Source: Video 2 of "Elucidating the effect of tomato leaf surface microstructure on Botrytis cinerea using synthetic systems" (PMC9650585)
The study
The authors cast the abaxial (lower) surface of a tomato leaf in the silicone polymer PDMS, so that the shape of the leaf is kept without its chemistry. They put conidia (spores) of the gray mold fungus Botrytis cinerea, isolate Bc-16, on this replica and on flat PDMS, and compare what the fungus does on each.

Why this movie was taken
It is one of two long live recordings. The file has no label, but the surface relief indicates the patterned replica, not the flat control. Conidia were added as a 10 µl drop (10^5 per ml) in water with 0.2% glucose and 0.2% KH2PO4. Single bright-field panel, no fluorescent marker. The replica can carry the outlines of epidermal cells, veins, stomata and trichomes, all in PDMS. The paper gives 18 h of filming with an image every 15 min; the interval in this file is not certain, and many frames are repeats. The captured field is about 1715 by 1447 µm; no clock or scale bar is visible.

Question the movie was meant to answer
How do the conidia behave over time on a surface with leaf-like relief, and does anything they do relate to the surface features?

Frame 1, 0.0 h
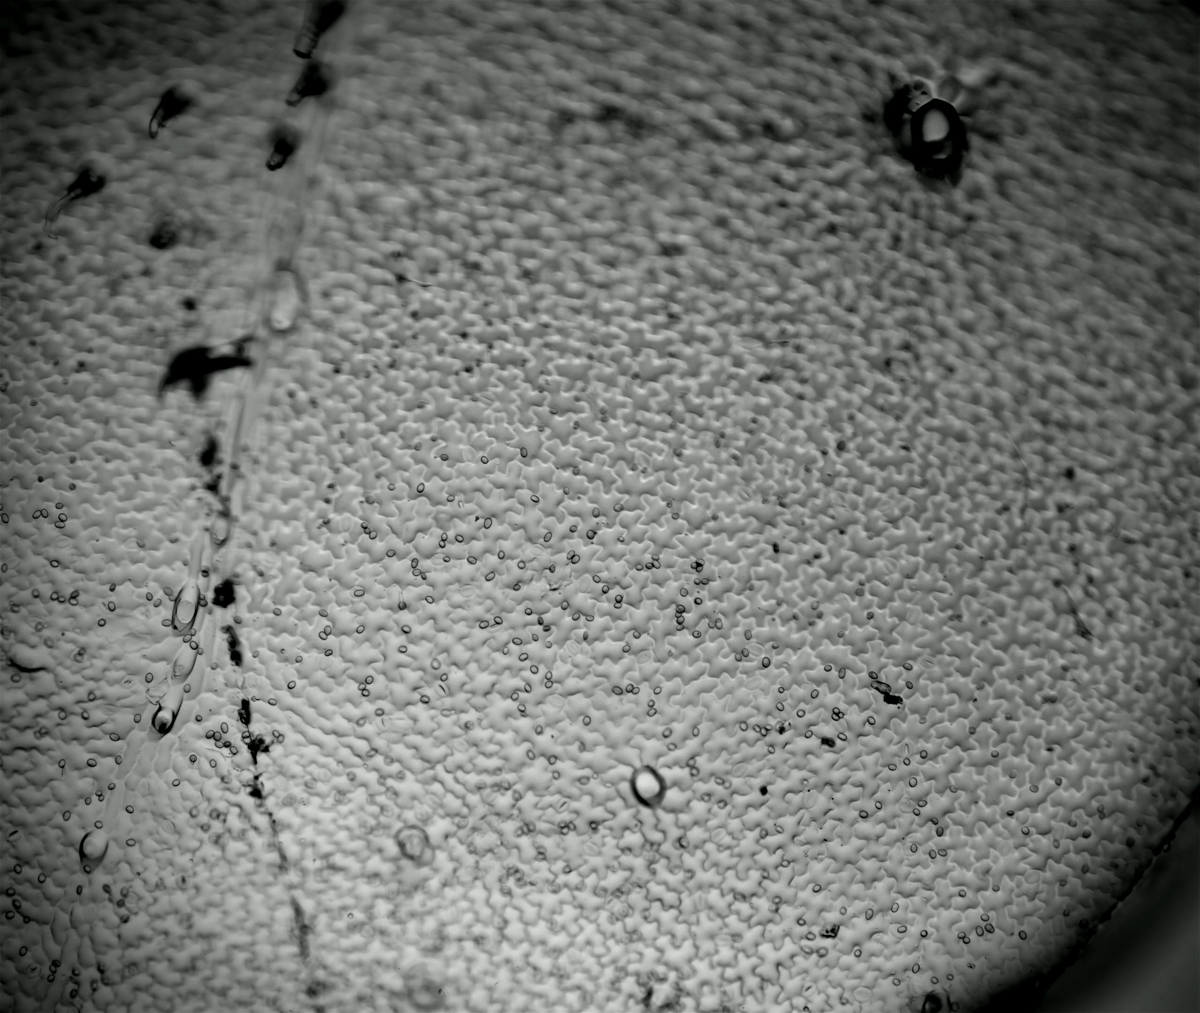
The only living cells here are *Botrytis cinerea* conidia. The lobed, jigsaw-like pavement cells, the vein with its elongated cells, the trichome-like projections along it and the faint stomatal outlines are all PDMS relief, with no cuticle chemistry, plant nutrients or defences.

In other work, a wetted conidium adheres, takes up water, resumes metabolism and swells. It then polarises and pushes out a germ tube, usually within hours. Sugar promotes germination on a hard surface, and a hard, hydrophobic surface can trigger it even without nutrients [PMC3032640]. The germ tube may stay short and end in an appressorium-like swelling, or it may extend into branching hyphae and, later, infection cushions. The replica asks whether topography alone affects where and how this happens, though judging its effect needs the flat control.

At the start nearly all conidia appear ungerminated: smooth ovals, roughly 10 to 15 µm long. One exception lies over the pavement cells to the right of the vein, where a fine curved line about 35 µm long leaves a single conidium. It could be a fibre, but an early germ tube is likelier, in which case this spore polarised before filming began. Conidia lie singly or in small groups, probably where they settled from the drop. They have no motility of their own, so their positions cannot show a preference for any feature. They look sparser toward the upper field, but blur there makes counts unreliable.

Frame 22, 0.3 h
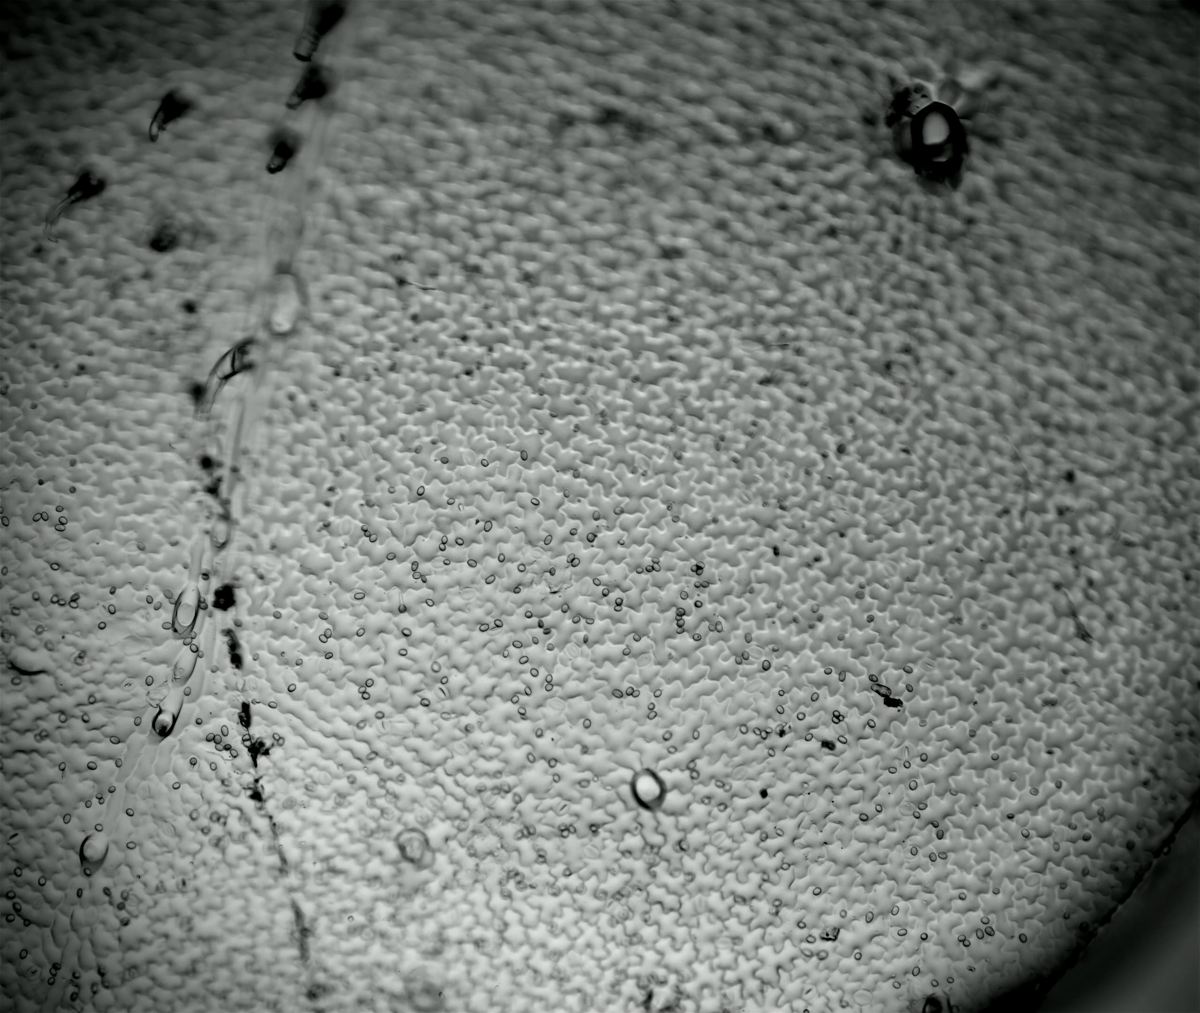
One conidium is already growing while the rest stay in their pre-germination phase. The fine line on the spore over the pavement cells right of the vein has lengthened from about 35 to 45 µm, with its base and path unchanged, as expected when vesicles add wall at a tip. The other conidia that can be followed remain smooth ovals, and any swelling is too small to resolve. This is expected so early: in other work, water uptake, restarted metabolism and polarity set-up precede visible outgrowth.

Most conidia keep their positions relative to each other and to the pavement-cell relief, so they have settled and may be starting to adhere. In *B. cinerea*, early attachment is weak and largely hydrophobic, and strengthens once a germ tube emerges [PMC3032640]; staying put does not by itself prove adhesion.

The largest change is physical. The opaque patch beside the vein has largely cleared to show a curved trichome replica, and a smaller patch below it has shrunk. Probably the hydrophobic relief had trapped air that the drop has now displaced or dissolved. Relief can thus control which surfaces are wet and available to the fungus; similar dark pockets remain along the vein.

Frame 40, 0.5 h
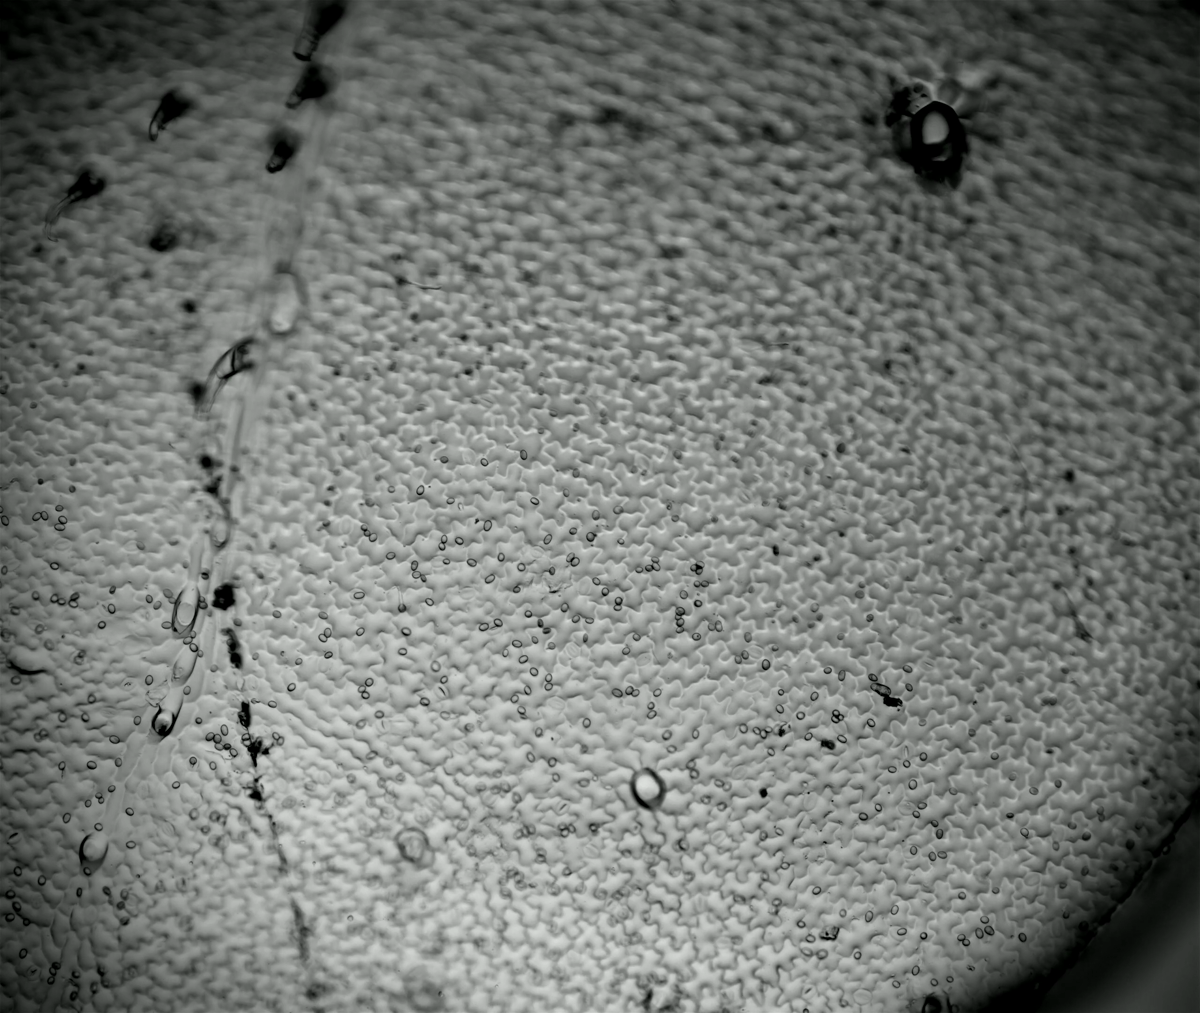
The one germinated conidium keeps extending its tube, now roughly 50 µm long, while the others are still in the lag before germination. Growth of one tip beside many quiet neighbours shows that spores in the same drop do not start together. The ungerminated ones that can be followed remain smooth ovals, and any swelling is below what this magnification resolves. The lag does not mean they are inactive: rehydration, protein synthesis and polarity set-up probably proceed inside the spore wall, but bright-field contrast cannot show them.

Most single spores and pairs, and the cluster beside the vein, keep their positions and spacing. This fits settled, possibly adhering cells, though a still drop would also leave them in place. So far, the relief has not visibly redistributed the spores.

Wetting has paused. The dark pockets below the cleared trichome replica and along the vein keep the same outlines as at 0.3 h. If they are trapped air, the remainder is pinned in recesses; some could instead be debris or casting defects.

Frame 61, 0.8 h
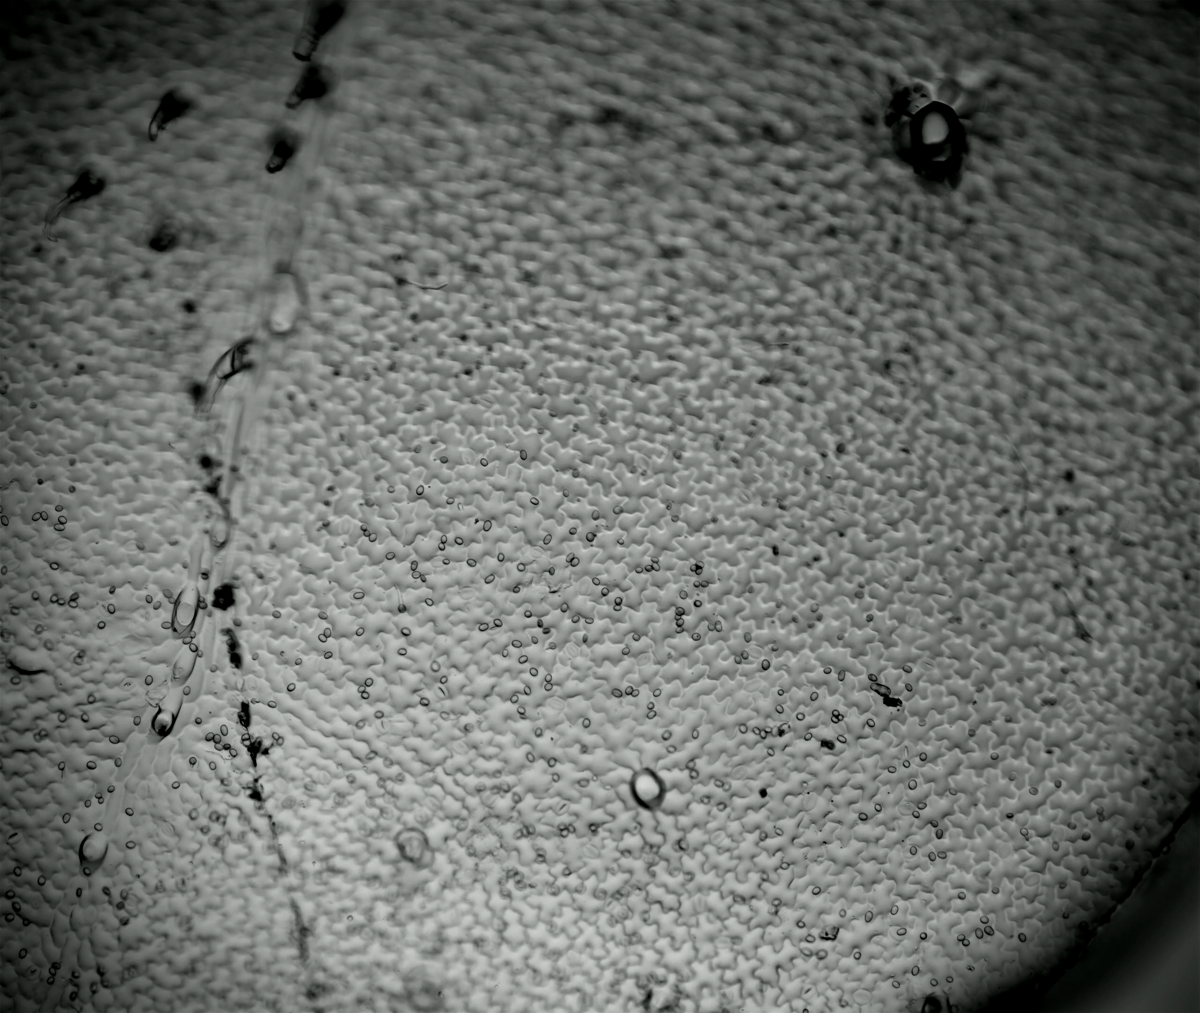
Most conidia remain in the pre-germination lag, while the early germling continues to grow. Its tube has reached about 60 µm and its newest part bends away from the earlier course, so the tip is choosing direction as it advances rather than following a preset straight line. The other spores that can be followed, including the group beside the vein and the pairs over the pavement-cell relief, are still smooth ovals. Most have kept their spacing, so nothing suggests that the relief is redistributing or aligning them. In other work, *B. cinerea* conidia with sugar commonly take a few hours to show a germ tube, so the quiet majority is no sign of poor viability or of inhibition by PDMS.

The wetting of the relief remains paused: the dark pockets along the vein and at the trichome bases hold their outlines. If they are trapped air, the easily displaced part went early and the rest is pinned in recesses. Their persistence fits debris or casting defects equally well, so which surfaces the fungus can reach there remains uncertain.

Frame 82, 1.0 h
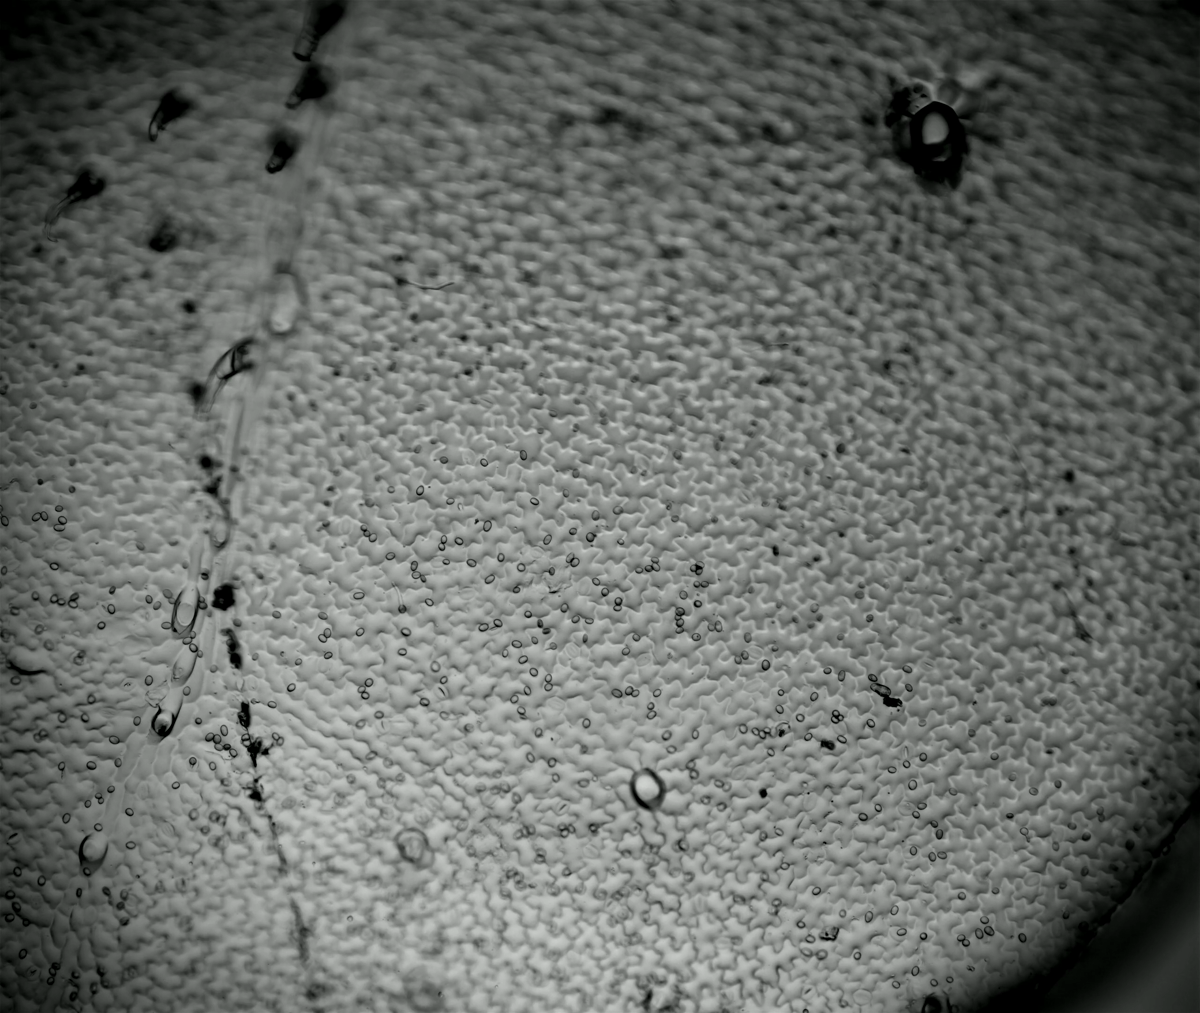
The early germling is still lengthening at its tip, while most conidia stay in the lag. Its tube is now about 70 µm long, double its length at the start, so it has advanced at roughly 35 µm per hour. Steady addition at the far end with a fixed base is the signature of tip growth and makes a fibre or replica feature unlikely. At that rate the tube would have emerged about an hour before filming, a guess that assumes constant speed.

Beside a small dark body among the pavement cells right of centre, another conidium has slowly pivoted and shifted by a few micrometres since the start while a short curved outgrowth beside it lengthens. It is probably germinating too, and its tube may be pushing the loosely held spore backward.

The other spores that can be followed, including the group beside the vein, remain separate smooth ovals. At about one hour this fits normal timing for *B. cinerea*. Neither early germling lies against a trichome or the vein, so nothing ties the first outgrowth to a raised feature. The dark pockets along the vein persist, so wetting there still appears stalled.

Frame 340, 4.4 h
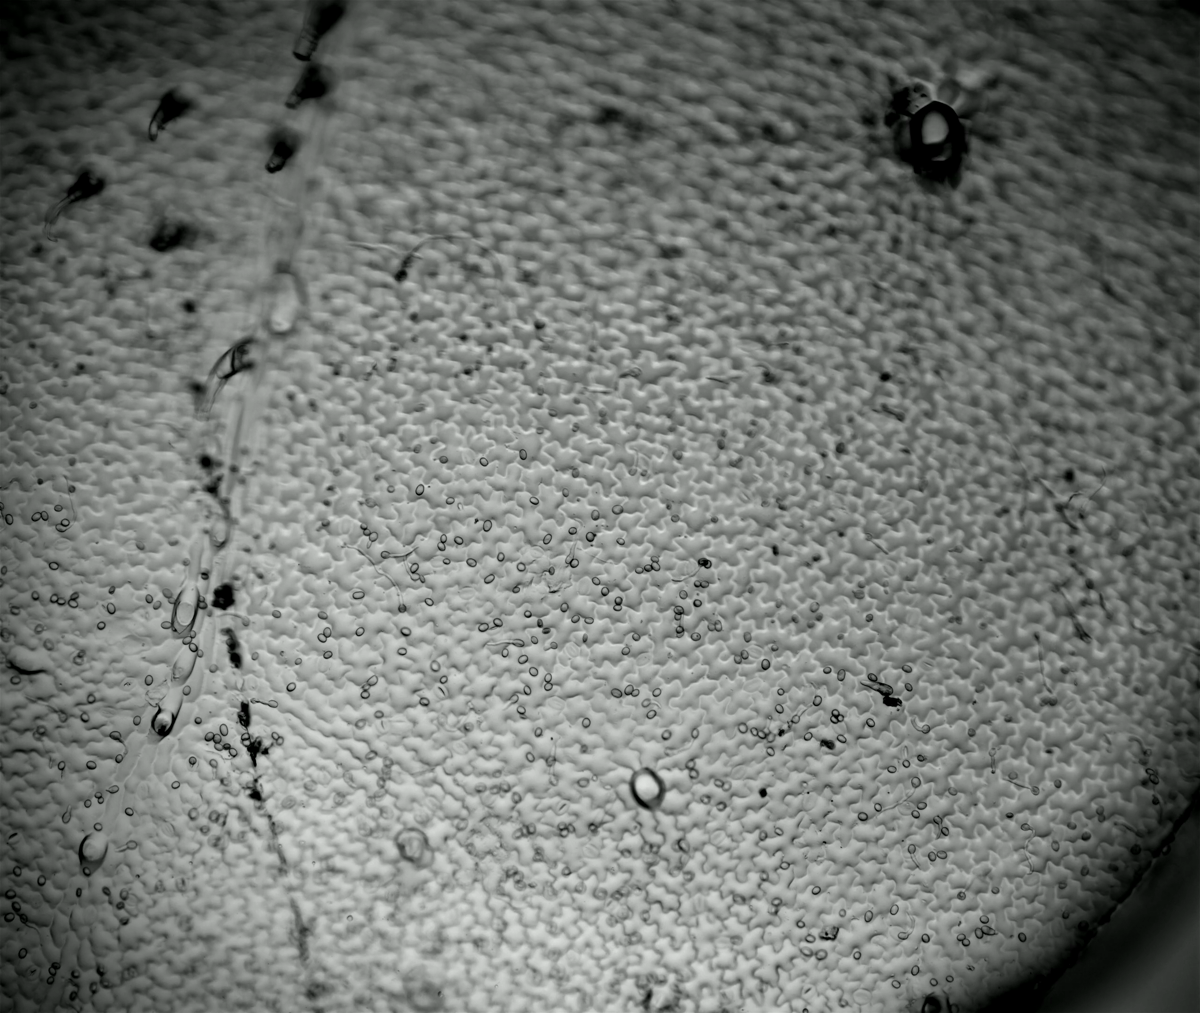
Germination is spreading from the first germlings to a minority of conidia, one spore at a time. A spore left of the vein shows a tube from about 1.3 to 1.8 h, another in the central field by about 1.6 h, and one beside the dark material along the vein by about 3 h. Most tubes now reach roughly 35 to 60 µm. This is probably polarised growth: vesicles deliver membrane and wall material to one tip while turgor drives it forward.

Most conidia are still bare ovals at their original sites; in one sharp central patch only about one in eight has a tube, so germination is strongly asynchronous. The tubes point in varied directions and show no consistent tracking of cell borders or the vein. Tips are too small here to judge appressorium-like swellings.

The earliest tube passed 120 µm by 2.6 h at nearly its former rate. Between 2.6 and 3.1 h the whole tube swung from a sagging line into a raised arch while its spore pivoted, and it kept lengthening. A growing tip cannot relocate its own older wall, so this germling was poorly attached along its length.

One more dark pocket by the cleared trichome replica shrank abruptly near 2.3 h, which again suits trapped air giving way.

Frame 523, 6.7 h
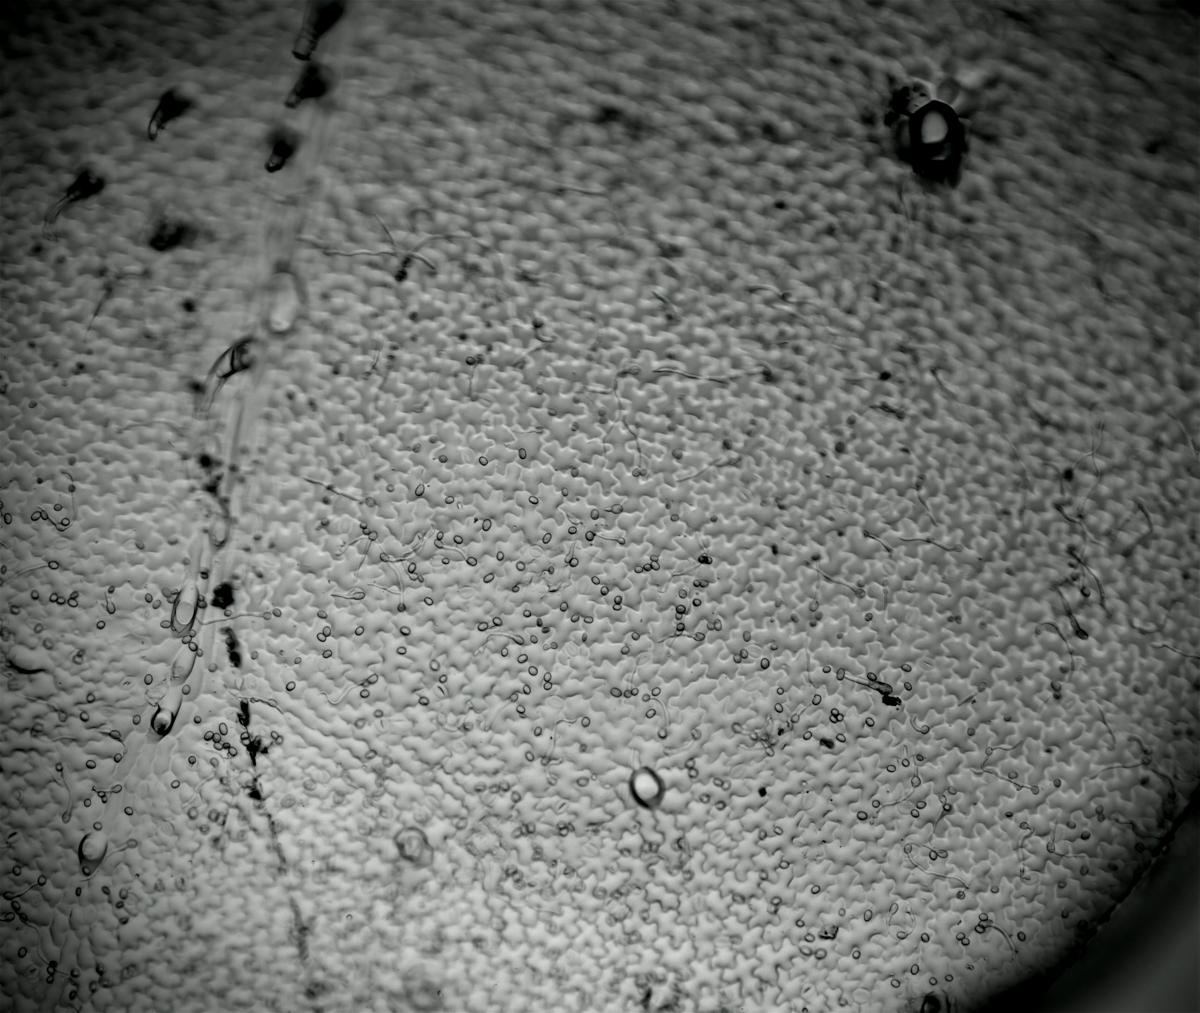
The germinated conidia are extending into young hyphae while further spores join them. To the right of the vein, one tube barely begun at 4.4 h is about 35 µm by 4.9 h, 60 µm by 5.7 h and roughly 95 µm by 6.7 h. Its tip advances about 30 µm per hour, sustained by continued secretion and wall building, with spore reserves and perhaps the supplied glucose as fuel.

One hypha meets the relief directly. It crosses the vein until its tip reaches the foot of a trichome replica; between 6.2 and 6.7 h its own spore is pushed back about 20 µm and the tube bends at the obstacle. Probably the tip could not advance through the PDMS, so turgor-driven extension moved the loosely held spore instead. A neighbouring conidium is carried along.

Many conidia remain bare, notably in the central field and the cluster beside the vein, while several of the longest hyphae lie in sparser areas above and to the right. Crowding might inhibit germination, but uneven focus hides spores and weakens the comparison.

Elsewhere hyphae curve over pavement-cell outlines in varied directions, so no general contact guidance is evident. Apparent Y-junctions could be branches or crossings, and no infection structures are clearly resolvable.

